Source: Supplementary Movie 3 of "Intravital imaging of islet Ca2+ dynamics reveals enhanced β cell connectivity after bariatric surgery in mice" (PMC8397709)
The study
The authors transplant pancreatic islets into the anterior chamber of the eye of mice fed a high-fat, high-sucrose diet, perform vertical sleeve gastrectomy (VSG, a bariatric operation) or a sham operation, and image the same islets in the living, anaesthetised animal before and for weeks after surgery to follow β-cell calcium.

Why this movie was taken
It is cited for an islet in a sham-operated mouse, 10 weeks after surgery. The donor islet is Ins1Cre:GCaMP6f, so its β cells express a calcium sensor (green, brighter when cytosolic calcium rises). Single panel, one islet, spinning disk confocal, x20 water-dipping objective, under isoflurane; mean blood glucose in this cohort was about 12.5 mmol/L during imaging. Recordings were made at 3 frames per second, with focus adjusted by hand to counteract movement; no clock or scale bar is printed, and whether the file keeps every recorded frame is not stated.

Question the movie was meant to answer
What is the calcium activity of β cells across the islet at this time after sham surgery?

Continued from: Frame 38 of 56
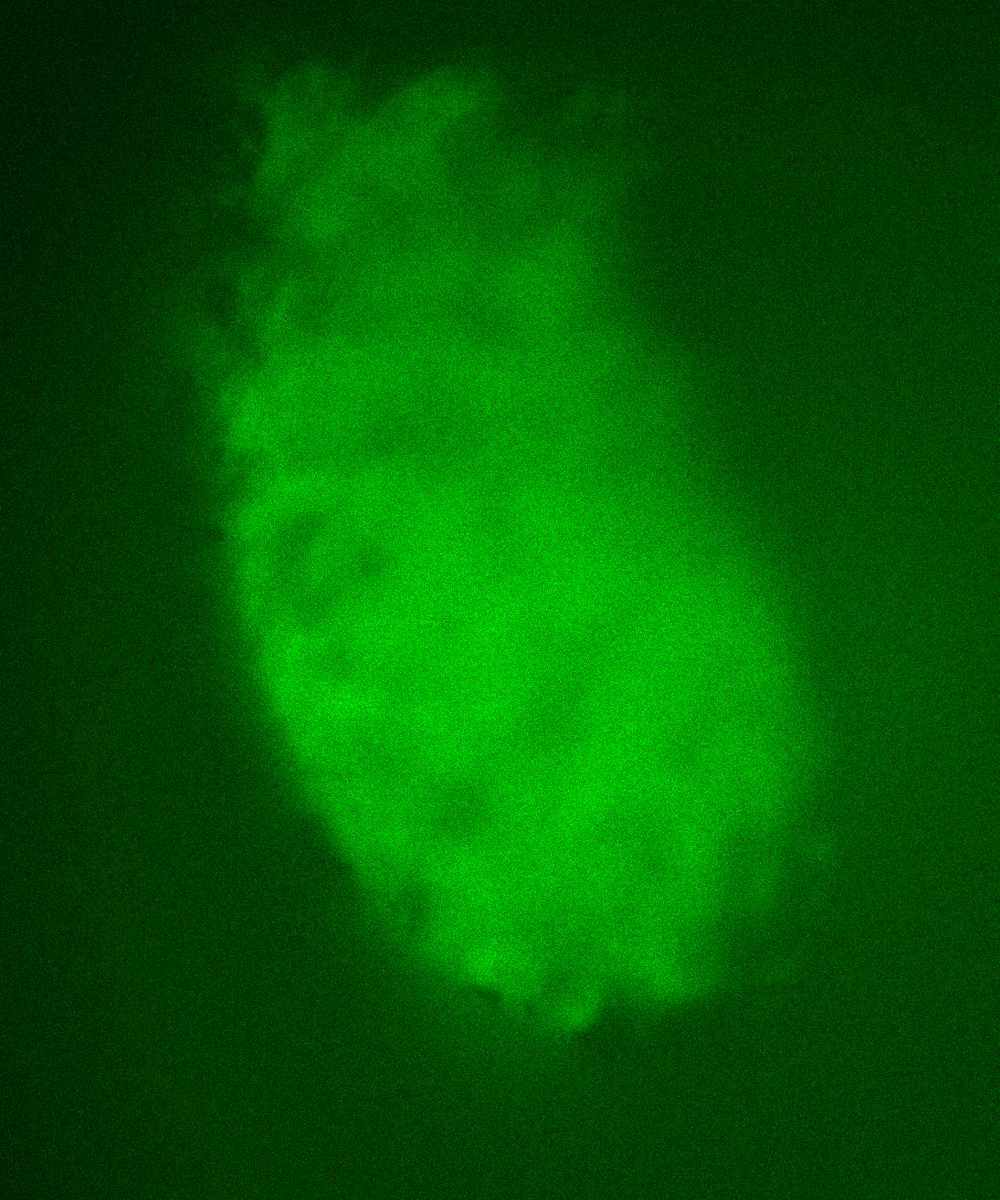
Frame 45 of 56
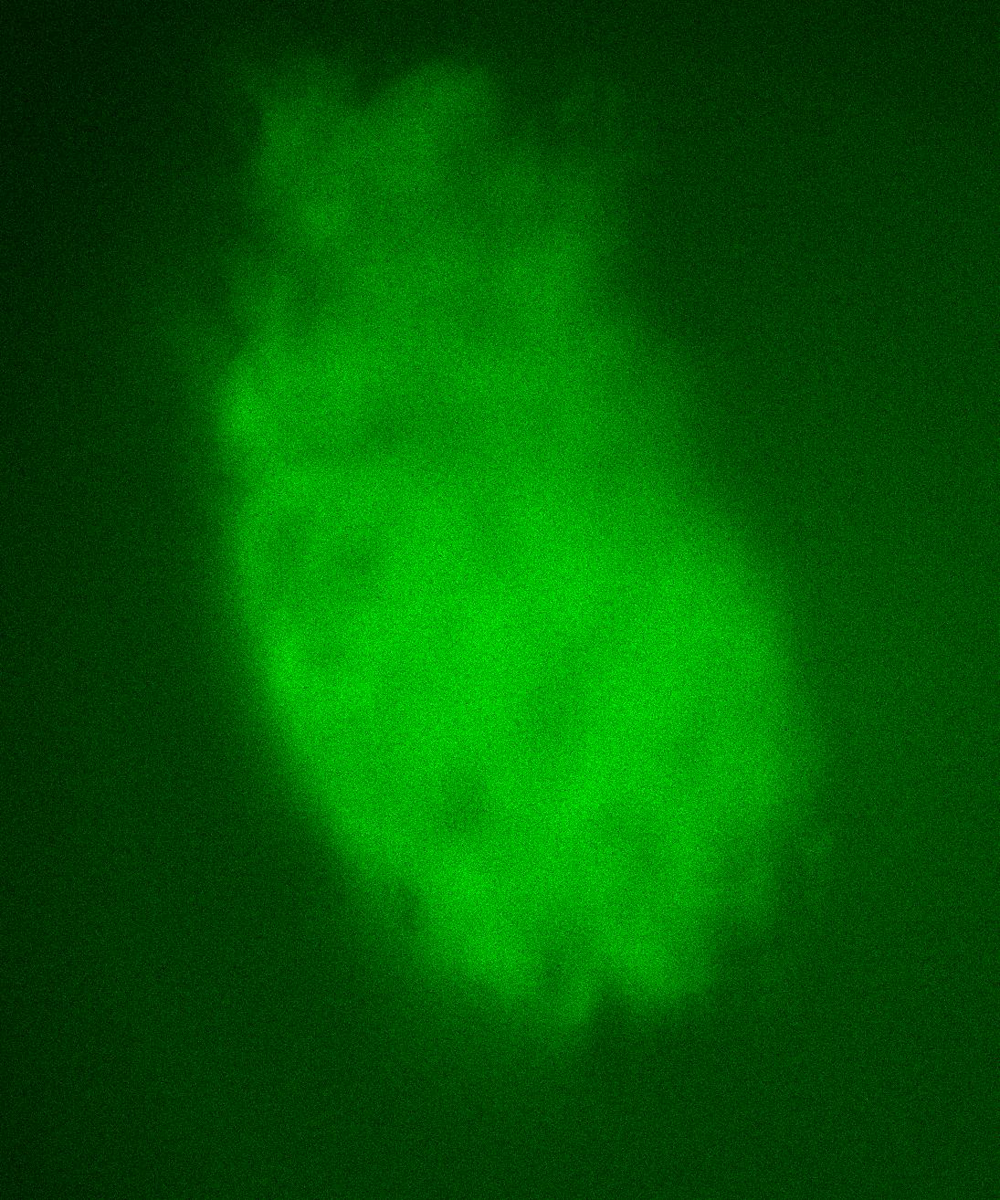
The β cells hold their calcium level for most of this interval, and in its last frame the inner body next to the wide flank brightens. Before that, when the islet returns to nearly the same position and depth, the body and the flank cells regain nearly the same GCaMP6f signal, and the group beside the notch follows the movement, so no pulse starts, no wave spreads and no cell fires alone.

The last frame is different. The islet softens as in earlier lapses, blurring the notch group and ragged end, but this time the inner body gains about 5% over background. Earlier lapses changed the same region by less than 1%, apart from the first, which dimmed it. Defocus alone therefore explains the change poorly, and a calcium rise may be starting in a sector of coupled cells. One blurred frame cannot settle it.

The regular cycle fits breathing, but at three frames per second a faster breath or heartbeat could appear as this slow rhythm, so 1.9 seconds may not be the true period.

About fifteen seconds have now passed at the recording rate. Over the earlier part, the cells may be silent or holding steadily raised calcium.

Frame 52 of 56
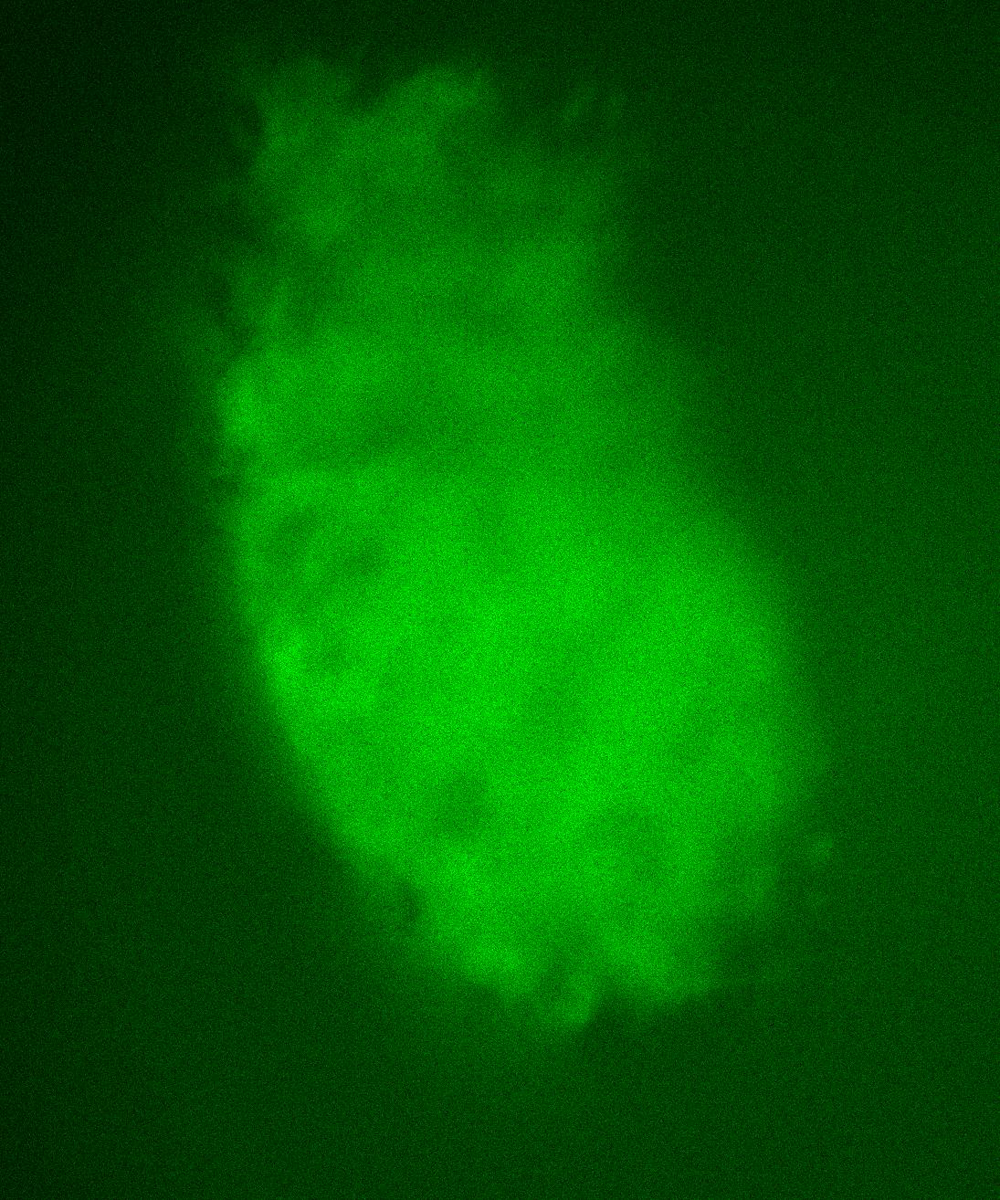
Calcium is now probably rising in the β cells of the islet body. The sector next to the wide flank stays brighter after focus returns, with the dim patches and edges as sharp as before, so the added GCaMP6f signal is not a product of blur. Late in the interval the body steps up again, reaching about 8% over background above its quiet level, and the cells toward the opposite edge begin to brighten in the last frame. The ragged end and the tissue next to it do not take part; a change in illumination or sensor would have touched them as well.

A rise that begins in one sector and reaches the far side later, about two seconds at the recording rate, is what calcium spreading between coupled neighbours would look like. Connexin36 gap junctions are the likely route, but nothing here reports them. Why the ragged end stays out is unclear: its cells may be poorly coupled, unresponsive or fewer.

The group beside the notch still follows tissue movement. A further softening comes six frames after the previous one, so the cycle is not strictly five frames long; breathing that varies or drifts against the frame rate would explain this.

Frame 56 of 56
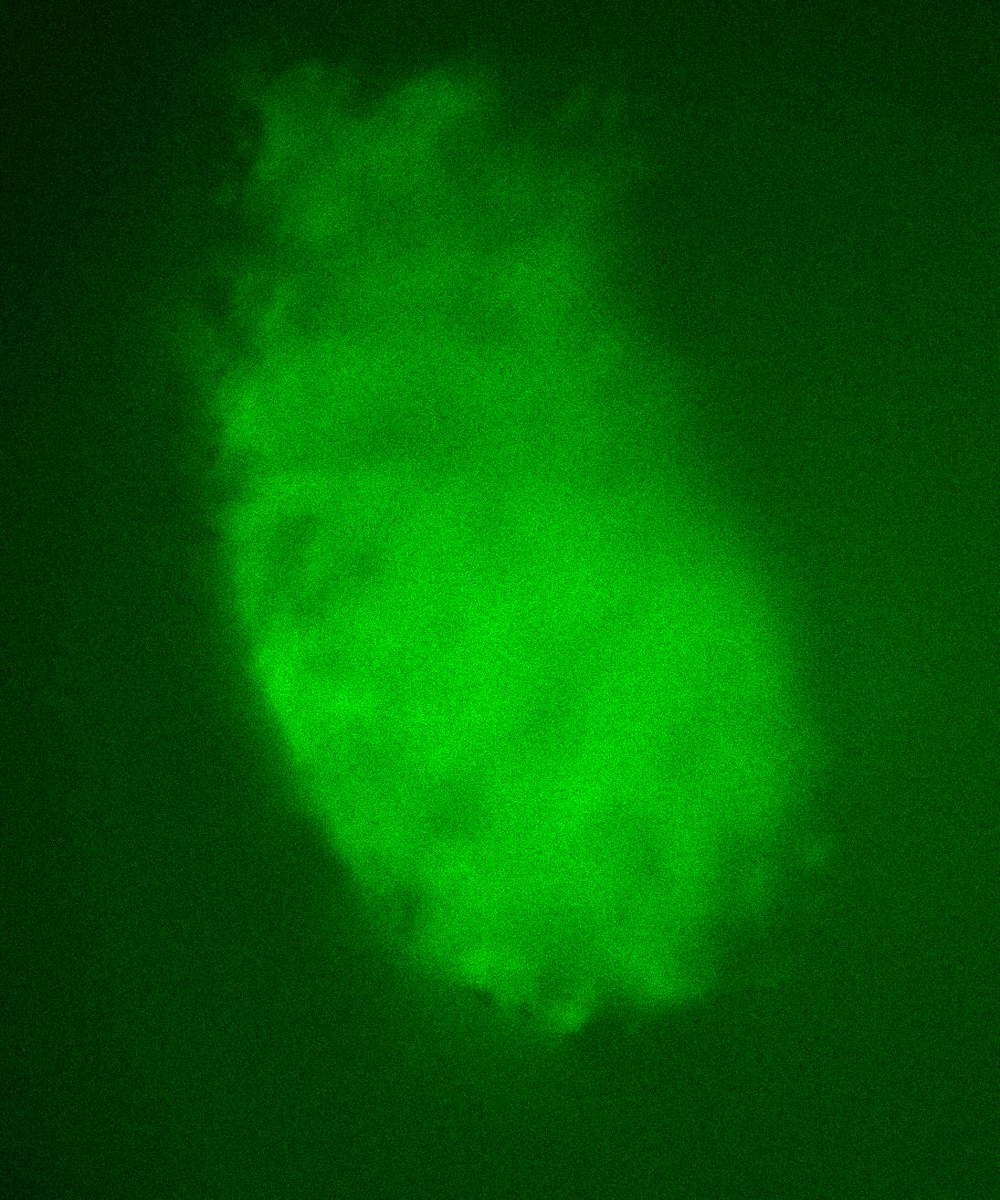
The β cells of the islet body end the recording with calcium apparently raised. The rise has reached the edge opposite the wide flank, where a small group brightens by about 14% over background and then eases back slightly, while the middle of the body stays about 10% above its quiet level. The ragged end remains outside the event and even dims a little. The same texture of cells and dim patches is seen before and after, so the cells have brightened in place; some change of depth may add to the signal at the edge itself.

This looks like a weak, partial calcium wave: it involves one part of the islet, crosses it over roughly three seconds at the recording rate, and is still high when the movie stops, so its peak and duration are unknown. With glucose near 12.5 mmol/L, if this animal matched its cohort, healthy coupled cells would be expected to give large, shared oscillations. In other diet-induced obese, hyperglycaemic mice, grafts in the eye lost much of their islet-wide wave activity (PMC11177084), so blunted glucose metabolism, calcium entry or coupling is a fair guess here. Isoflurane, which disturbs insulin secretion in mice (PMC4908499), could also contribute, and this movie alone cannot separate these causes.

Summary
The islet draws on a mouse whose glucose should enter its β cells, raise ATP, close KATP channels and open voltage-gated calcium channels. The resulting calcium rise drives insulin release, and connexin36 junctions normally spread it between neighbours. In this graft, ten weeks after sham surgery, calcium activity was weak and partial. The movie lasts about 18 seconds at 3 frames per second if no frames were dropped.

A small group on the wider flank brightened by frame 7, peaked near frame 13 and merged with its neighbours by about frame 20, most simply a local calcium rise and fall. The body then stayed quiet until frame 45, when the sector next to that flank brightened. The rise took in the middle of the body by frames 51 to 52 and the opposite edge by frames 53 to 54, reaching about 10% over background in the middle and about 14% at that edge. The ragged end did not join. The movie stops with the body still raised.

The whole graft moved every five to six frames (about 1.9 seconds), probably with breathing. The group beside the notch changed with this movement and gives no evidence of calcium activity.

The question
Over this short recording, β cells show low, regional calcium activity: one local event at the flank (frames 7 to 20) and one weak, wave-like rise in the body (from frame 45). No event involves the whole islet. Other recordings from the same study, whose conditions are not identified here, include rises that roughly double an islet's signal over background, so this one is small by comparison. The answer is partial. A slow drift in tilt could explain the flank event, though not easily the later rise, which keeps the same cell pattern and spares the ragged end. There is no baseline or glucose step to show resting calcium, and the late rise is cut off before its peak or duration is known. Orderly spread suggests some coupling but does not measure it, and one islet cannot assign the weakness to diet, sham surgery or isoflurane.

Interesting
First, the late rise starts beside the flank that was active earlier and crosses toward the opposite edge over roughly three seconds. These cells could act as an initiating region; I am moderately sure of the direction, but a single event cannot show a fixed leader. Longer recordings of the same islet would show whether later waves start there, and silencing that sector with targeted light would test whether they need it.

Second, the ragged end does not join the rise. It could have fewer β cells, less sensor, weaker coupling or poor glucose response. Its exclusion is clear, its cause uncertain. A calcium-insensitive β-cell marker would correct for sensor and depth, a glucose step or KCl challenge would test its response, and connexin36 staining afterwards would test coupling.

Third, dim patches inside the islet keep their arrangement from frame 1 to frame 56, even while cells around them brighten. They are probably vessels or cells lacking the sensor, though quiet β cells are possible; I am moderately sure. An injected vascular dye during imaging, then insulin and glucagon staining of the graft, would separate these.

